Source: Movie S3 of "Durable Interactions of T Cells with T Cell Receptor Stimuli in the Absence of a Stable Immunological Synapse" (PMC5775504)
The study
The authors place freshly isolated T cells on glass carrying T cell receptor stimuli, either uniform or restricted to printed spots. They ask whether cells use a stable, symmetric contact (synapse) or a motile, asymmetric one (kinapse), and how this relates to how long they stay.

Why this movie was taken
It is a close-up of one human naive CD8 T cell at a 10 µm printed spot of anti-CD3 antibody (OKT3). The glass is also coated with the chemokine CCL21 and the adhesion ligand ICAM1. Left: DIC overlaid with interference reflection (IRM), which darkens the cell in close contact with the surface and helps distinguish it from other cells passing by; the spot is magenta (the paper reports Alexa Fluor 647 on the stamped anti-CD3). Right: outlines of the cell (white) and spot (magenta). The printed clock runs from 00:05:00 to 03:03:00 (h:min:s), about 2 min per frame. Scale bar 10 µm.

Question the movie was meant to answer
How do the shape and position of a naive T cell relative to a spatially limited stimulatory spot behave over time?

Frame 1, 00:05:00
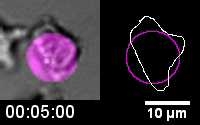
A human naive CD8 T cell sits on a printed patch of anti-CD3, which crosslinks its T cell receptor complex in place of peptide–MHC. Around the patch, CCL21 acts through CCR7 to keep actin polymerising and the cell motile, while ICAM1 gives the integrin LFA-1 something to grip. In other work, receptor signalling delivers a stop signal: it raises LFA-1 adhesion and spreads actin outward in a ring, giving a symmetric synapse. If the ring breaks, protrusion concentrates on one side and the contact becomes a motile kinapse. The patch, only slightly smaller than the cell, sets these tendencies against each other, testing whether the cell centres on the stimulus, crawls across it or leaves.

At 5 min the cell has engaged the anti-CD3 but has not taken the shape of the spot. Its outline is angular and elongated, about 17 µm long. Lobes reach past the anti-CD3 edge at several places, while one flank of the spot stays uncovered. The cell is therefore asymmetric and probably still protruding onto CCL21/ICAM1, more kinapse-like than a settled synapse. A single frame cannot show which lobe leads, or whether the cell is arriving, spreading or moving. Another cell lies close by, outside the traced outline.

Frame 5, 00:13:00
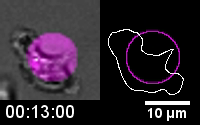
The cell stays attached to the anti-CD3 but cannot hold a symmetric contact. Its body first bulges over one flank of the spot. By 9 min it covers nearly the whole stimulus, with a single lobe still extending onto CCL21/ICAM1, the closest it comes to a synapse. By 11 min that symmetry has broken: the cell has withdrawn from one side of the spot and pushed lobes out on the other. At 13 min it wraps the rim as a crescent, leaving much of the anti-CD3 bare.

This supports the kinapse reading, though the cell swings about the spot rather than crossing and leaving it. Probably, receptor and LFA-1 bonds tether part of the contact while CCR7-driven actin keeps generating fronts at changing positions. The concave edges and the pointed tip left on the spot suggest actomyosin tension between remaining attachments. Steps of several micrometres in 2 min mean faster protrusions could be missed, and a passing neighbour might contribute to the 11 min side lobe.

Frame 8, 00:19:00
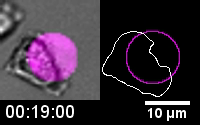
The T cell settles into a lopsided contact: it stays on the same flank of the anti-CD3 for the whole interval, with about 40% of the spot bare. By 15 min the pointed tip on the spot is gone and the deep concavity has filled, leaving one edge that runs across the stimulus and moves little through 19 min. The side on CCL21/ICAM1 remodels much more. The cell stretches to about 18 µm with a narrow end lobe at 15 min, becomes more compact by 17 min, then draws out two corners joined by a nearly straight margin at 19 min.

Probably receptor and LFA-1 bonds retain the part on the stimulus while CCR7-driven actin keeps extending the free side. The straight margin suggests cortical tension between two adhesive corners. Retention thus does not require symmetry here, and the earlier swinging has slowed, at least at this sampling. A neighbour beside the bare side at 15 min has moved off by 17 min, whereas the tracked cell remains.

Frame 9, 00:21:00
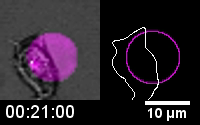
The T cell keeps its hold on the same flank of the anti-CD3 but redistributes the rest of its body along the spot's rim. The far corner on CCL21/ICAM1 that stood out at 19 min has pulled in by about 3 µm, and the straight margin is gone. The second corner has given way to a narrow lobe pointing away from the spot. It runs out of view, so the cell is at least 16 µm long and its tip cannot be judged. Over the stimulus, the thin margin near that corner has withdrawn by several micrometres while the thicker body behind it barely moves, so coverage falls from nearly 60% to just under half.

Probably the 19 min corners were temporary adhesions: they released under actomyosin tension while actin pushed elsewhere. A small new corner bears a thin thread, perhaps a retraction fibre. Whether the narrow lobe is a front or a trailing uropod is unclear. Either way, the cell is still polarised and remodelling, yet retained. The neighbour has left the view.

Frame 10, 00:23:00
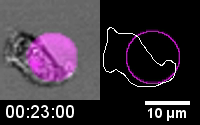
The T cell swings its long axis around while keeping its hold on the anti-CD3. The narrow lobe that ran out of view at 21 min has pulled back by at least 3 µm, and that flank now hugs the rim. Next to it, a new rounded lobe has advanced about 4 µm over bare stimulus, just inside the spot's edge. At the other end of the contact, the cell has given up a strip of anti-CD3, while its far side has flared about 2 µm further onto CCL21/ICAM1. Coverage recovers from just under half to about 55%.

The earlier lobe's quick loss suggests a transient protrusion rather than a lasting uropod, though it may have swung onto the spot. Probably new receptor and LFA-1 bonds support the advance while actomyosin pulls in unsupported regions. The straight edge between the rim and the new lobe fits cortical tension. The flared end could be a rear or a competing front. The contact thus turns over, gaining stimulus in one place and losing it in another, without becoming symmetric.

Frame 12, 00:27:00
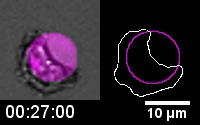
The T cell draws its body in around the anti-CD3 and spreads further over it, yet still fails to close into a symmetric synapse. By 25 min it has become rounder, about 14 µm across. The lobe on the stimulus has withdrawn by over 2 µm, while the opposite end of the contact has regained the strip lost at 23 min. By 27 min the flared far side has shortened markedly, and a new arm has advanced about 4 µm along the spot to just past its rim. The cell is now a thick crescent covering roughly 60% of the stimulus, with another protrusion on CCL21/ICAM1.

The flare's loss argues against a sustained front there; it was probably a rear or a transient extension pulled in by actomyosin. Receptor and LFA-1 bonds probably keep the rest anchored while actin rebuilds the arms. The smooth concave edge between them fits cortical tension, which may oppose filling the bare region. More stimulus is engaged, but polarity persists.

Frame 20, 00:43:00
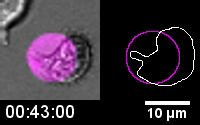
The T cell circles the anti-CD3 without leaving it, ending on the flank opposite the one it had held since 15 min. It first shifts further along its original side at 29 min, then reverses; by 33 min its body bulges more than 4 µm past the rim midway between the two flanks. A neighbour presses on the bare side at 31 min and could have helped start this, but it is gone by 33 min. By 37 min the cell is stretched about 19 µm between two opposing lobes on CCL21/ICAM1. One then wins: by 41 min the other has shrunk to a thin tail on the stimulus, and by 43 min the winning side is a broad, smooth body about 3.5 µm past the rim.

The long hold on one flank was therefore temporary, not a fixed anchorage. The zone of the spot between the flanks remains covered in these frames, so the cell probably pivots on renewed receptor and LFA-1 bonds there while the competing actin fronts pull against each other. The finger pointing at the abandoned flank is probably membrane still held by anti-CD3 as actomyosin retracts the rear, though a new probing protrusion is possible. About 60% of the stimulus stays engaged: retention with turnover, still kinapse-like.

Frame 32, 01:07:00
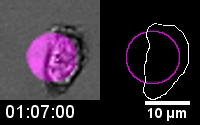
The T cell now settles on the flank it reached at 43 min, turning a tailed crescent into a half-moon lying along the anti-CD3. As the body recedes, the tail thins into a straight thread: at 49 min it spans about 4 µm of otherwise bare stimulus, ending about 1 µm inside the abandoned rim and in line with the earlier tail. It is gone by 51 min. This favours a retraction fibre held taut at its far end until it released, although the tail is traced shorter at 45 and 47 min, so brief regrowth is possible. The cell then creeps back over the spot, covering somewhat over half at 47 min and nearly 80% at 55 min, while its free side draws in from about 5 to 3 µm past the rim. By 67 min it covers about two thirds and is 17 µm long, with lobes past the rim at both ends.

Receptor and LFA-1 bonds probably hold this flank while CCR7-driven actin remodels the ends; the nearly straight inner edge fits cortical tension. At 59 min the cell tilts away from one end as neighbours pass, perhaps jostled, but regains that end by 61 min. Large swings have given way to local remodelling, still without symmetry.

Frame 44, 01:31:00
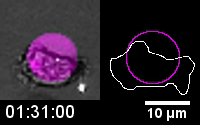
The T cell abandons the flank it had just settled on and pivots about a quarter turn along the rim of the anti-CD3, so the lull I noted at 67 min was a pause, not an end to the large swings. By 71 min the old end has thinned to a point on CCL21/ICAM1. At 75 min that point has shrunk back onto the stimulus, while a broad lobe runs out of view on the new side, about 4 µm or more past the rim. At 77 min the cell lunges further round, with a faint, ruffled lobe reaching about 8 µm past the rim. By 79 min this lobe has collapsed to under 3 µm and the cell is compact again, but it stays on that side.

The cell then rocks: at 87 min its mass lies toward one end with about half the spot covered, and at 91 min it straddles the rim, about 19 µm long, with opposing lobes. One prong coincides with a bright speck and may not be cell. Probably CCR7-driven actin fronts compete while renewed receptor and LFA-1 bonds near the spot's centre, covered in nearly every frame, act as the pivot. Retention persists, still asymmetric.

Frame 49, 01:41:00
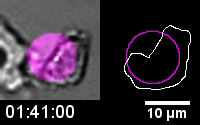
The T cell first gathers into a compact contact, then pivots about an eighth of a turn along the anti-CD3 rim. By 93 min the opposing lobes are withdrawn, and through 95 min the cell covers roughly two thirds of the stimulus, with a blunt point on CCL21/ICAM1. At 97 min side horns and a broad outer lobe reappear and the inner edge falls back. By 99 min the horns have shortened and the outer lobe has narrowed to a stalk running out of view, probably a uropod or retracting rear.

The pivot is fast: between 99 and 101 min the stalk disappears and a new lobe reaches nearly 4 µm past the rim, away from a neighbour now abutting the spot. Jostling could have triggered the turn, but earlier swings needed no such contact. Near the neighbour the traced lobe is uncertain, because the visible cell edge runs straighter. Probably a new actin front pulled the body round while receptor and LFA-1 bonds held the centre; the cell remains asymmetric but retained.

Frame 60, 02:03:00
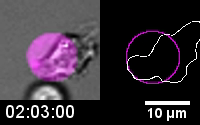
The T cell switches its protrusion back and forth between two opposite sides of the anti-CD3, so after nearly two hours on the stimulus it still polarises and repolarises. By 105 min its mass has swung to the side the neighbour vacated, with a broad lobe about 5 µm past the rim. At 109 min it reaches out about 5 µm on the other side while covering nearly 90% of the stimulus, its closest approach to a synapse since 9 min. Coverage holds at 111 min, but with lobes already out on several sides, and the cell then draws into an oval with opposing lobes at 113 min and gives up stimulus. At 117 min the first side dominates again, reaching over 6 µm past the rim; at 121 min the cell is stretched about 21 µm between both sides. By 123 min a lobe on the other side runs out of view, leaving an arm on the spot.

Probably CCR7-driven actin fronts compete across a contact that receptor and LFA-1 bonds keep tethered near the spot's centre. A neighbour reaches one lobe at 113 min and another abuts the spot at 123 min, but the reversals by 109 and 121 min occur with none in contact, which weakens jostling as the cause. Near-full engagement thus does not lock in symmetry.

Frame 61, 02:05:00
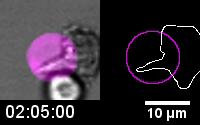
The T cell has shifted most of its body off the anti-CD3 and now looks like a migrating kinapse, with a broad front on CCL21/ICAM1 and a narrow tail still on the stimulus. The arm of 123 min has thinned to a pointed strip and its tip has retracted about 2 µm. The inner edge has fallen back by up to 3.5 µm, so only about a third of the spot stays engaged. Past the rim, the narrower extension has become a wide, dark sheet, consistent with close contact on CCL21/ICAM1, and it still runs out of view.

Probably CCR7-driven actin spreads this front on LFA-1 bonds while actomyosin pulls in the rear, with remaining receptor bonds holding the tail. The spot's centre is now bare, so the central pivot I proposed is not a fixed anchor. A neighbour pressing beside the tail could contribute, and it makes the nearby traced lobe uncertain. This could be the start of departure or another swing.

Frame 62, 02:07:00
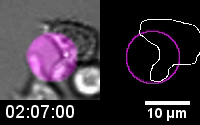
The T cell does not follow through on the departure suggested at 02:05; it swings back around the anti-CD3 as a crescent. A new arm has advanced nearly 5 µm along the rim, mostly outside the stimulus on CCL21/ICAM1. The pointed tail has drawn back about 3 µm and become a blunt lobe that now reaches the opposite rim. Coverage recovers from about a third to over 40%, while the broad sheet beyond the spot narrows where it leaves the view.

So the sheet was probably not a committed front. CCR7-driven actin has probably shifted to the new arm as actomyosin pulls in the old extension, with receptor and LFA-1 bonds still holding the stretch of spot that stays covered. The blunt lobe could be the old tail swept round or fresh protrusion. A rounded neighbour lies in the angle between the body and this lobe, and a second neighbour sends a process over the bare stimulus on the lobe's other side. Jostling may therefore contribute, and the traced margin there is uncertain.

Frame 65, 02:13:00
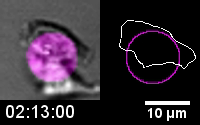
The T cell abandons the extension that looked like a departure and pulls itself back over the anti-CD3, turning about an eighth of a circle along the rim. At 02:09 the sheet is back in view and the body bulges past the rim on an adjacent side, with coverage down to about a third. By 02:11 an arm has crossed the spot to the opposite rim, raising coverage to roughly half. At 02:13 the cell is about 17 µm long and covers around 60%, with lobes past the rim at both ends.

The blunt lobe of 02:07 narrows to a point, then a thread, its tip staying almost in place, before disappearing. This favours an old tail over fresh protrusion: receptor bonds probably pinned the tip until actomyosin tension released it. CCR7-driven actin probably built the new arm, with receptor and LFA-1 bonds stabilising it over the stimulus. The neighbour is clear of the spot at 02:09, but one presses on the uncovered side by 02:13, making the inner margin there less certain.

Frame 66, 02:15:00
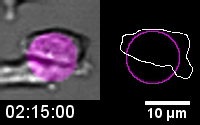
The T cell keeps about the same hold on the anti-CD3, around 60% of the spot, while moving its body along the rim toward one end. The outer bulge onto CCL21/ICAM1 has drawn in by about 2 µm, leaving that margin almost flush with the rim. The cell has filled out beside the favoured end, where a rounded lobe has advanced over 2 µm around the rim and a notch separates it from a second corner. The opposite end barely moves, so this is redistribution more than a whole-cell swing.

Probably actomyosin pulls in the bulge while CCR7-driven actin extends the new side, with receptor and LFA-1 bonds holding the overlap. The inner edge has straightened and lost its point. Cortical tension could do this, but an elongated neighbour now lies along the uncovered side and may press the edge flat or limit spreading there. The cell remains asymmetric and retained.

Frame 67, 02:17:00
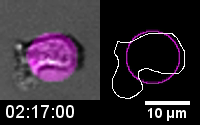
The T cell reverses its favoured direction, giving up the end it was filling at 02:15 and spreading along the opposite side of the anti-CD3. The rounded lobe and second corner there have withdrawn by about 2 to 2.5 µm, leaving a smooth margin close to the rim. On the other side a new lobe has wrapped around the spot, reaching about 5.5 µm past the rim. The inner edge has advanced roughly 2 µm, raising coverage from about 60% to 80%.

The neighbour has gone, and the lobe and advancing edge occupy space it had held or bordered. This supports it having limited spreading, though earlier reversals without contact show the cell can also turn unaided. The lobe is faint and uneven in DIC, probably a thin, ruffled, CCR7-driven actin front, although its trace is uncertain. Receptor and LFA-1 bonds probably hold the enlarged overlap while actomyosin retracts the old side. More stimulus is engaged, but polarity has flipped rather than disappeared.

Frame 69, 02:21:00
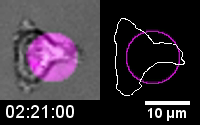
The T cell builds on the 02:17 reversal and takes on a strongly polarised, kinapse-like shape, with a broad side on CCL21/ICAM1 and a narrowing tail across the anti-CD3. At 02:19 the new side thickens and bulges nearly 5 µm past the rim. By 02:21 that bulge has shortened to about 2.5 µm while a new corner has pushed out by over 3 µm, leaving a nearly straight margin about 17 µm long with ruffled ends. This supports the faint 02:17 lobe as real protrusion.

On the far side, the contact narrows from about 9 to 4 µm, yet its tip stays at the rim. Probably actomyosin draws in the flanks while receptor and LFA-1 bonds pin the tail, and CCR7-driven actin spreads the front sideways. Coverage falls to about two thirds, with the centre still engaged. A neighbour touches the front at 02:19 but is gone by 02:21, so contact cannot be sustaining this polarity. Departure or another swing remains possible.

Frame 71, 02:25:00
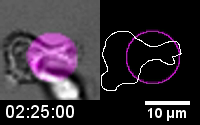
The T cell stretches into a dumbbell nearly 20 µm long, with most of its body on CCL21/ICAM1 and a narrow bridge to the far rim of the anti-CD3. At 02:23 one corner of its front has pulled in by about 4 µm, while the opposite side sends a lobe out of view and a pointed corner reaches about 5 µm past the rim. By 02:25 that lobe has withdrawn, leaving a rounded body and a side knob about 7 µm out.

On the stimulus, the waist thins from over 4 to about 3 µm and coverage falls to roughly half, yet the far end stays at the rim and remains wider than the waist. Probably receptor and LFA-1 bonds pin that end while CCR7-driven actin pulls the body outward and cortical tension narrows the bridge. The wide end could also be a competing front. A neighbour abuts the spot at 02:25, making the adjacent margin uncertain, and may have deflected the lobe, but the outward shift preceded it.

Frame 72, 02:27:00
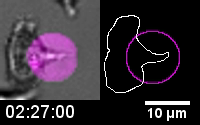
The T cell pulls its far end in from the opposite rim and becomes more strongly polarised, with a broad body on CCL21/ICAM1 and only a tapering tail across the anti-CD3. The wide end of the dumbbell has collapsed from about 5 to 1 µm across, its tip has drawn back nearly 3 µm, and coverage falls from about half to just over a third. The body now lies along the rim, about 17 µm long: one end has extended over 3 µm, while the side knob has merged into a smoother margin.

This argues against a sustained competing front at the far end. Probably some receptor and LFA-1 bonds released under actomyosin tension, while those remaining hold the tail, which still crosses the spot's centre. CCR7-driven actin probably spreads the body sideways as well as outward. The neighbour has cleared the spot, so contact there cannot be sustaining this shape, though a cell near the body's lower end makes that margin less certain. The cell resembles the 02:05 near-departure, which reversed.

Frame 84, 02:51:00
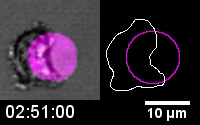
The T cell again reverses an apparent departure, rebuilding its hold on the anti-CD3 and swinging along the rim and back. The recovery is fast: by 02:29, one frame after the tail stage, a broad contact covers about two thirds of the stimulus. It has slipped to under half by 02:31 as the body shifts around the spot, stretching to over 20 µm at 02:39 with opposing ends on CCL21/ICAM1. By 02:41 one end has collapsed and the other side runs out of view. At 02:43 about two thirds of the cell lies off the stimulus and coverage is just over a third, about as low as at 02:05 and 02:27. This too reverses: within 4 min the cell is back on its earlier flank with half the spot covered, and at 02:51 it is a thick crescent bulging over 4 µm past the rim.

Probably competing CCR7-driven actin fronts win in turn, while receptor and LFA-1 bonds persist in the sector between the two flanks, which stays covered even as the spot's centre is bared. The smooth inner edge fits cortical tension. A neighbour abuts the cell at 02:47, making that margin uncertain, but the cell swung toward it and keeps its side after it leaves, arguing against simple pushing.

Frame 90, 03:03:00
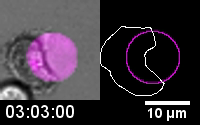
The T cell keeps one flank of the anti-CD3 for these 12 min but keeps changing where it protrudes onto CCL21/ICAM1. By 02:55 it has lengthened along the rim to about 17 µm with a nearly straight inner edge. At 02:57 the outer bulge has shrunk from over 4 µm to just over 1 µm, while a lobe at one end runs out of view. The bulge then rebuilds, to about 5 µm at 02:59 and almost 6 µm at 03:03, as the end lobe draws back to under 3 µm.

This exchange probably reflects competing CCR7-driven fronts within limited membrane and actin, with receptor and LFA-1 bonds holding the overlap. A neighbour lies by that end at 02:55 and abuts the cell at 03:03, so it may contribute and makes the margin there uncertain.

Coverage stays near 40–50%, with the spot's centre at or just outside the edge. After three hours the cell is retained yet still asymmetric: a kinapse tethered to its stimulus, with no lasting synapse in these frames.

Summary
Anti-CD3 on the spot engages the T cell receptor, which in other work promotes adhesion and arrest. CCL21 and ICAM1 around it support motility through CCR7 and LFA-1. Held between these cues, the naive CD8 T cell stayed in contact with the spot in every frame from 5 min to 03:03, typically covering about 60% of it (range about 30–90%), but kept remodelling. It nearly covered the stimulus at 9 min, then became a crescent and held one flank from 15 to 27 min. It had reached the opposite flank by 43 min and settled there until 67 min, before pivoting again. Near-full coverage at 109–111 min was also brief. At 02:05, 02:27 and 02:43 about two thirds of the cell lay outside the spot, yet contact was rebuilt each time. The cell ended as a crescent covering under half the spot. No part of the spot stayed covered in every frame, so the hold cannot rest on one fixed anchor. Probably receptor and LFA-1 bonds tether a shifting part of the contact while actin fronts compete and actomyosin retracts the losing side.

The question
For this cell, the movie answers the question clearly: it remains at the spot for about three hours but keeps changing shape and swinging around it, without a lasting symmetric contact. Crescents at 27 min and 03:03, on-spot arms at 02:03 and the lobed contact at 02:17 show the asymmetry; 43 min shows the change of flank. Near-full coverage at 9 and 109 min did not last. This behaviour fits a kinapse tethered to its stimulus; in the literature, a motile kinapse can still give a durable interaction through confined migration [PMC6643047]. Stable symmetry is not needed for retention here. The mechanism is answered only partly, because one cell, without receptor, integrin, actin or calcium readouts, cannot show what retains it or how typical it is.

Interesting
1. The apparent departures at 02:05, 02:27 and 02:43 all reversed; after 02:27 coverage doubled within 2 min. The remaining receptor contact may redirect protrusion back to the stimulus, although chance turning on a sticky tail could suffice. Confidence: high in the reversals, low in the cause. Test: track many cells with an F-actin reporter, on spots with and without anti-CD3, and block LFA-1.

2. The cell often left stimulus bare behind a smooth, concave inner edge while its outer side ruffled and protruded. Cortical tension or preferential protrusion on CCL21/ICAM1 may limit spreading over the spot. Lack of room is not the whole reason: in another movie of the study, a cell on a spot about 20 µm wide, large enough to hold it, circled repeatedly and straddled the rim in nearly every frame. Confidence: moderate. Test: omit CCL21, print ICAM1 only within spots, or inhibit myosin II.

3. Tail tips sometimes stayed almost fixed while the tail thinned (02:07–02:13, 02:19–02:21, and perhaps the thread at 49 min), suggesting locally strong bonds that release under tension. Confidence: low to moderate, given 2 min sampling and uncertain traces near neighbours. Test: image receptor and LFA-1 by TIRF at second intervals, with traction-force probes.

